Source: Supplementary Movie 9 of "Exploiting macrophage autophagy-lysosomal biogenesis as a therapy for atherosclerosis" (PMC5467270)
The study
The authors examine the autophagy-lysosome system of mouse macrophages in culture and in atherosclerotic plaques, and test how the transcription factor TFEB and the sugar trehalose affect it.

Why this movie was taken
It belongs to a set of live recordings comparing culture medium (DMEM), bafilomycin, PBS and trehalose. Here the cells are thioglycollate-elicited peritoneal macrophages from GFP-LC3 mice, incubated in PBS, which the authors use as nutrient starvation. Green is GFP-LC3, a fluorescently tagged autophagosome coat protein used as an autophagy marker; it can be spread through the cell or concentrated in spots on autophagosomes. There is one panel and no other marker. Images were taken on a confocal microscope at 37 °C and 5% CO2, every 30 s for about 20 min (40 frames). The methods say treatments were added after the first image. No clock or scale bar is visible in the two frames checked, and the scale is not given.

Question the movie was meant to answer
Does the amount or distribution of GFP-LC3 in macrophages change during 20 min in PBS, and if so, when and how?

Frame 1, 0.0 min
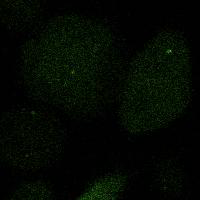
These macrophages are at baseline, with most of their GFP-LC3 apparently soluble and little of it on autophagosomes; according to the methods, this first image precedes the PBS. Each cell shows a dim, diffuse haze of reporter. One cell carries a clear bright spot near its periphery, probably an autophagosome or a small cluster of them, and two neighbours have only a few faint candidate spots, hard to separate from noise at this low signal. One partly visible cell is brighter throughout, so reporter level or the depth of the optical section differs between cells.

In other work, cytosolic LC3-I is conjugated to phosphatidylethanolamine on growing phagophores, which turns diffuse signal into puncta. The autophagosomes then fuse with lysosomes, where acid quenches GFP and proteases degrade LC3 on the inner membrane. Spot number therefore reflects formation minus clearance, and a single spot could be a new autophagosome, one awaiting fusion or an aggregate.

PBS will remove amino acids, glucose and serum. This normally inactivates mTORC1, releasing ULK1 to start autophagosome formation and letting TFEB enter the nucleus, although its transcriptional effects would probably be too slow to matter within 20 minutes. The test is whether puncta multiply, or whether rapid lysosomal turnover keeps them few.

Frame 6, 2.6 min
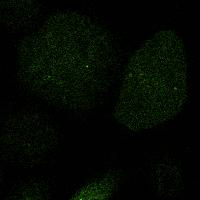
The macrophages keep only a few GFP-LC3 puncta each, but those puncta come and go within a minute or two while the diffuse pool barely changes. In the cell with the clear peripheral spot, that spot is lost by 1.0 min. A second, deeper in the cell, appears faintly at 0.5 min, stays bright until 2.1 min and is barely detectable by 2.6 min, when a dimmer one persists near the opposite edge. The large neighbour also shows spots at changing positions, including a sharp one at 2.6 min.

Autophagosomes in other cells usually take several minutes to form, so such abrupt changes probably reflect vesicles carried along microtubules through a thin optical section. Losses could also be fusion with lysosomes and GFP quenching, which one channel cannot distinguish. With no sustained rise in puncta, there is no visible starvation response yet; upstream mTORC1 signalling could already have changed unseen.

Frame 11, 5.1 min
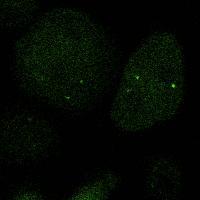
The two large macrophages now hold GFP-LC3 on a few longer-lived structures, an early hint of autophagosome build-up that is still too small to attribute to PBS. In the cell that began with the clear peripheral spot, the dim punctum near the opposite edge brightens unevenly but stays nearly in place. It looks doubled at 4.6 min and is a single, brighter spot at 5.1 min, so two vesicles may have fused or overlapped. Across the cell, a faint spot sharpens by 3.6 min and persists, and a weaker one appears below it from 4.1 min. The neighbour's sharp spot fades, but two others persist from 3.6 min and brighten.

Gradual gain at a nearly fixed site fits lipidated LC3 accumulating on a growing phagophore better than the rapid transit favoured earlier, although clustering or slow drift into focus could look similar. Slower lysosomal clearance could also let spots persist. The diffuse pool is not visibly depleted, as expected if so few structures recruit only a small fraction of it.

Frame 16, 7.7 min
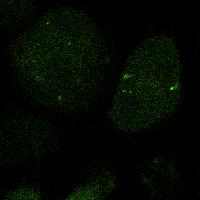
The two large macrophages now carry GFP-LC3 at more sites, strengthening the hint of autophagosome build-up, though the gain is only a few structures per cell. In the cell with the bright edge punctum, the single spot across from it gives way to a short chain by 5.6-6.2 min, then a cluster closer to the cell margin. Below it, intermittent signal resolves into two spots at 7.7 min. The neighbour loses its inner spot by 7.7 min but gains one in its upper half from 7.2 min; another there, seen only at 7.7 min, is provisional.

The clusters probably reflect several phagophores or autophagosomes gathering or forming close together, although vesicles entering the optical section would look similar. The edge punctum stays bright and gains a dim extension toward the margin from 7.2 min, perhaps an adjoining vesicle or elongated membrane. Its persistence argues against completed acid quenching, but it could be an aggregate. Without a DMEM comparison here, PBS cannot be credited.

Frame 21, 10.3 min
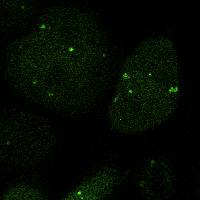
The macrophages now gather GFP-LC3 onto puncta in several cells at once, the strongest sign so far of autophagosome build-up. In the large neighbour, both upper spots persist, including the one called provisional, and brighten over about 2.5 min while drifting only slightly. That gradual gain fits lipidated LC3 accumulating on growing phagophores. The bright elongated cell shows a faint spot at 9.2 min that is bright by 9.7 min and joined by a second by 10.3 min, though more of this partly visible cell is also entering the section. The dim cell beside it carries weak spots from about 8.2 min, and faint ones appear in two other dim cells, on either side of the large neighbour, from 9.7 min.

In the cell with the edge punctum, the dim extension resolves into a second body by 8.2 min, favouring an adjoining vesicle over elongated membrane, and the pair becomes a compact cluster. One of the two spots near the opposite margin becomes a bright inner punctum, and another inner spot appears above it from 9.7 min. Formation is probably outpacing clearance, though neither is measured directly. The timing fits starvation-induced ULK1 activation, but a focus shift could also reveal spots in several cells together, and PBS remains unproven as the cause.

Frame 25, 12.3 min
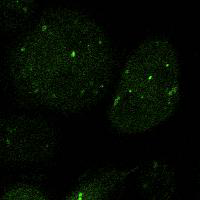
The macrophages are now turning over GFP-LC3 structures as well as adding them, so sites gain and lose signal side by side. In the cell with the edge cluster, that cluster loosens and dims by 12.3 min and the upper spots on the opposite margin fade. The lower inner punctum, steady until 11.8 min, drops by about a third within 30 s, while a faint new spot appears close beside it. Both are visible at 12.3 min, so the new one is not simply the old one displaced. Meanwhile the elongated patch on the opposite margin strengthens, the upper inner punctum about doubles in brightness, and a new spot near the far margin sharpens from 11.3 min. Opposite changes within one cell argue against a uniform focus shift or bleaching. Each fading could reflect fusion and acid quenching, or a vesicle moving in depth.

In the large neighbour, the upper peripheral spot becomes a small ring from about 10.8 min, probably LC3 coating a rounded autophagosome around unlabelled cargo, although clustered vesicles could look similar. Its inner punctum elongates and drifts slightly, while faint spots appear near its periphery. The bright elongated cell keeps its intense pair, now closely apposed, and shows a thin process toward its dim neighbour. Autophagy is probably active, but the cause remains open.

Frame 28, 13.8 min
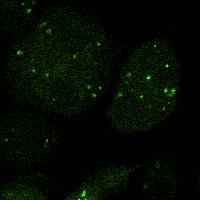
The macrophages keep assembling GFP-LC3 structures while losing others, with gains outnumbering losses in both large cells and puncta now spreading through their dimmer neighbours. In the large neighbour, the faint peripheral spots strengthen into a group of three by 13.8 min, two inner spots appear at 12.8 min and persist, and the left-edge spot enlarges. The dim cell below it gains a spot at its facing margin from 12.8 min, and the partly visible cell on its other side now holds about three. These gains over a minute or more fit LC3 recruitment to several phagophores, although vesicles could also be gathering in the optical section.

The large neighbour's bright central punctum broadens at 12.8 min, then collapses within 30 s to a dim streak and finally a small spot. In the other large cell, the fading lower inner punctum is gone by 12.8 min, while the new spot beside it doubles in brightness at a fixed site by 13.8 min. Lysosomal fusion and acid quenching could act that fast on the lost ones, but so could movement out of focus. The former ring loses its outline while a separate neighbouring spot becomes ring-like, so my single-autophagosome reading is less secure. The edge cluster brightens again and separates into distinct bodies, so its earlier dimming was not lasting clearance; the opposite patch shrinks to a compact spot.

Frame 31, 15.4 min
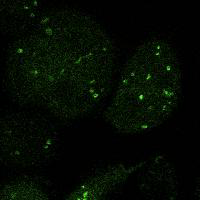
The macrophages are maturing some GFP-LC3 structures while starting others, so autophagosome build-up continues alongside loss. In the cell with the edge cluster, the lower central punctum grows and brightens at a nearly fixed site, as expected if lipidated LC3 accumulates on one growing membrane. A second spot joins the upper one from 14.4 min, and a lower-margin spot, faint at 14.9 min, is bright by 15.4 min. Meanwhile, the opposite-margin patch is gone by 14.4 min and the edge cluster blurs and dims, through dispersal, fusion with lysosomes or movement out of focus.

In the large neighbour, one of the three peripheral spots becomes a small ring that holds from 14.9 to 15.4 min, probably LC3 around a rounded autophagosome. LC3 on a single-membrane endosome or phagosome could look alike. A similar ring in the first cell is seen only at 15.4 min. The neighbour's inner spot stretches into a streak from 14.9 min, perhaps a tubule or vesicles aligned along a microtubule.

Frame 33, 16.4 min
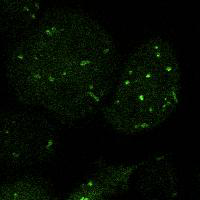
The macrophages are now mainly reshaping and repositioning their GFP-LC3 structures, with little net gain in number. In the large neighbour, the peripheral ring is lost by 15.9 min, and its site becomes an elongated structure by 16.4 min. The left-edge spot looks ring-like at 15.9 min, then flattens to a short bar, while the inner streak condenses into a thicker, brighter body. This weakens my reading of the peripheral ring as a rounded, closed autophagosome. Tubular LC3-positive membranes, open phagophores seen from changing angles or several small vesicles moving past one another fit better.

In the other large cell, the central punctum stays bright and fixed, so it is not yet acid-quenched, whereas the edge cluster disperses into a thin line along the margin, perhaps vesicles strung along the cortex. The ring there fills in within 30 s, so it was not a stable structure. Formation and loss may be nearing balance, but three frames cannot establish a plateau.

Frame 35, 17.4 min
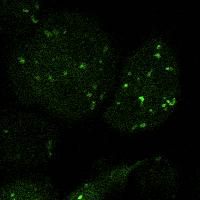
The macrophages are mostly regrouping the GFP-LC3 structures they already have, consistent with the near-balance suggested earlier. In the cell with the edge cluster, the cortical line shortens and the nearby streak resolves into discrete spots by 16.9 min; by 17.4 min they form a tight group with a curved body at the margin. This second recovery argues that dispersal there was movement rather than lysosomal clearance. Motor-driven transport and tethering could produce such cycles. The lower central punctum stays bright but becomes lobed, probably through an adjoining vesicle or membrane remodelling, while the inner spot above it dims and stretches by 17.4 min, through partial quenching or movement out of focus.

In the large neighbour, the elongated peripheral structure separates into several spots, so apposed vesicles now fit better than a single tubule, although a tubule could fragment. The elongated cell's signal briefly forms a bright loop at 16.9 min, then compacts, too fast to establish phagophore closure.

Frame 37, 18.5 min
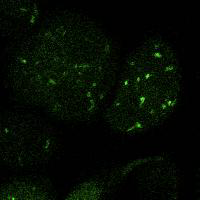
The macrophages keep remodelling and moving their GFP-LC3 structures, with the two large cells now diverging. In the cell with the edge cluster, the inner spot that had dimmed and stretched becomes compact and bright by 18.5 min, so my suggestion of partial quenching now looks unlikely; movement through the optical section fits better. A small spot beside it also strengthens steadily, as LC3 recruitment or drift into focus would produce. The lower central punctum develops a hooked tail, and the lower-margin pair becomes a bright body with a thin trailing line, probably a vesicle train or LC3-coated tubule.

In the large neighbour, the central spot spreads by 17.9 min into a thin streak, while its upper spots fade, perhaps through transport, fusion with lysosomes or defocus. The elongated cell loses its intense punctum within 30 s as its body and process change shape; exit from view is likelier than degradation. Near-balance still fits, without proving PBS as the cause.

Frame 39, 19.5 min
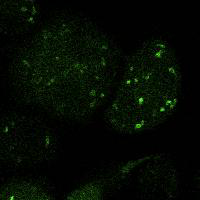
The macrophages end the recording with GFP-LC3 on many more structures than at baseline, still exchanging and reshaping them rather than adding many. In the cell with the edge cluster, the lower central punctum loses its hooked tail and rounds up at its long-held site, so this membrane has avoided lasting acid quenching. The thin line trailing from the lower-margin body is gone by 19.0 min, probably a tubule retracting or vesicles leaving the section; the body looks ring-like at 19.5 min, but one frame cannot establish a closed autophagosome. The inner spot that had recovered dims and breaks up again, while one edge-cluster member becomes compact and bright.

In the large neighbour, the central streak disperses and the left-edge spot fades after 19.0 min, as faint spots appear along the facing margin.

The redistribution fits starvation-induced autophagy. It was tentative at about 5 min and clear at 10 min, but more than half of the gain in puncta came after that, before the number levelled off at about 16-17 min. Diffuse reporter remains, and this recording alone resolves neither PBS as the cause nor formation versus slowed clearance.

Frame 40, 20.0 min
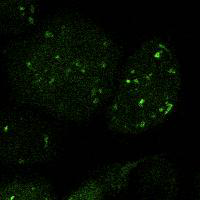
The macrophages keep reshaping existing GFP-LC3 structures in this last interval, without an obvious net gain, so the near-balance holds. In the cell with the edge cluster, separate cluster members become a curved band along the margin within 30 s while the compact member dims slightly. That is too fast for new autophagosome growth and fits vesicles lining up, probably by motor-driven transport, or membrane turning within the optical section. The lower-margin ring gives way to a dim, granular patch; fusion and acid quenching could do this, but so could movement in depth, and a stable closed autophagosome is not supported. The central punctum remains bright with a faint tail.

In the large neighbour, the left-edge spot becomes compact and brighter again, so the fading I reported was not lasting clearance, and an upper patch sharpens too. Puncta remain far more numerous than at baseline, consistent with starvation-induced autophagy, but PBS remains unproven as the cause.

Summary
In macrophages, soluble LC3 is lipidated onto growing autophagosome membranes, turning diffuse GFP-LC3 into puncta. Fusion with acidic lysosomes then quenches GFP and degrades the inner-membrane LC3, so punctum number reflects formation minus clearance. At 0.0 min the cells hold mostly diffuse reporter, with one clear punctum and a few faint candidates. Until 2.6 min spots come and go without lasting gain. From about 3.6-5 min a few persist and brighten in place, and by 7.7 min each large cell has about four. Between about 8 and 10.3 min puncta also appear in other cells. By 13.8 min each large cell has roughly a dozen, while some structures fade. Gradual brightening at nearly fixed sites fits LC3 recruitment to phagophores; the lower central punctum of the cell with the edge cluster grows over about 4 min (12.3-16.4 min), compatible with autophagosomes forming within 10 min in other cells (PMC11555699). After about 16-17 min punctum number levels off and the cells mainly cluster, disperse and reshape structures, so gain and loss are probably near balance. Many apparent losses reversed, favouring movement through the section. An older inner punctum in the same cell, lost between 11.8 and 12.8 min without return at its site, is a better candidate for clearance.

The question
The distribution changes: GFP-LC3 shifts from mostly diffuse to many puncta in several macrophages. The change is tentative at 5.1 min, present at 7.7 min, clear by 10.3 min, steepest at about 9-15 min and maintained at 20.0 min. In the cell with the edge cluster, the punctate share of signal rises from about 1% to 23%, the diffuse level falls by roughly 15% from its 8-10 min value, and total signal in the section changes by less than about 15%. This supports redistribution over new reporter, although one section of a compressed recording does not measure the whole cell. In the large neighbour the punctate share reaches only about 8%; its total rises as its section enlarges.

In the companion DMEM recordings, one field shows no lasting rise and the other only a few late puncta, so imaging alone does not usually produce this response. Trehalose gives a rise that subsides, and the bafilomycin field already has many puncta at its first usable image and gains more. These are single fields with different reporter levels, so PBS is the probable but unproven cause. Without bafilomycin in PBS, faster formation cannot be separated from slower clearance.

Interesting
First, LC3 structures at one cell's margin repeatedly disperse and regroup (12.3-13.8, 16.4-17.4 and 20.0 min). They may be tethered at the cortex or shuttled by motors. The regrouping is fairly secure, the mechanism a guess. Volumetric imaging with labelled microtubules, with and without nocodazole, would test it.

Second, rings and loops often last under a minute, while the lower central punctum in that cell, first faint at 12.3 min, stays bright from about 14.4 to 20 min. Some rings may be LC3 on single-membrane endosomes or clustered vesicles, and the punctum a slow autophagosome or aggregate. Thioglycollate-elicited macrophages carry abundant lipidated LC3 and can form it without ATG7 (PMC8632316), so non-canonical LC3 membranes deserve a test. Confidence is low at this resolution. Correlative electron microscopy, FIP200 loss versus loss of the ATG16L1 WD40 domain, and tandem mCherry-GFP-LC3 with a lysosome marker would discriminate.

Third, the cells respond unevenly: the dim cell beside the elongated one gains few lasting puncta, whereas two similarly dim cells each gain three or four. Reporter level alone is therefore an unlikely explanation; activation state or section depth could differ, with moderate confidence in the difference. Whole-cell counts against mTORC1 activity, with endogenous LC3 staining, would test it.

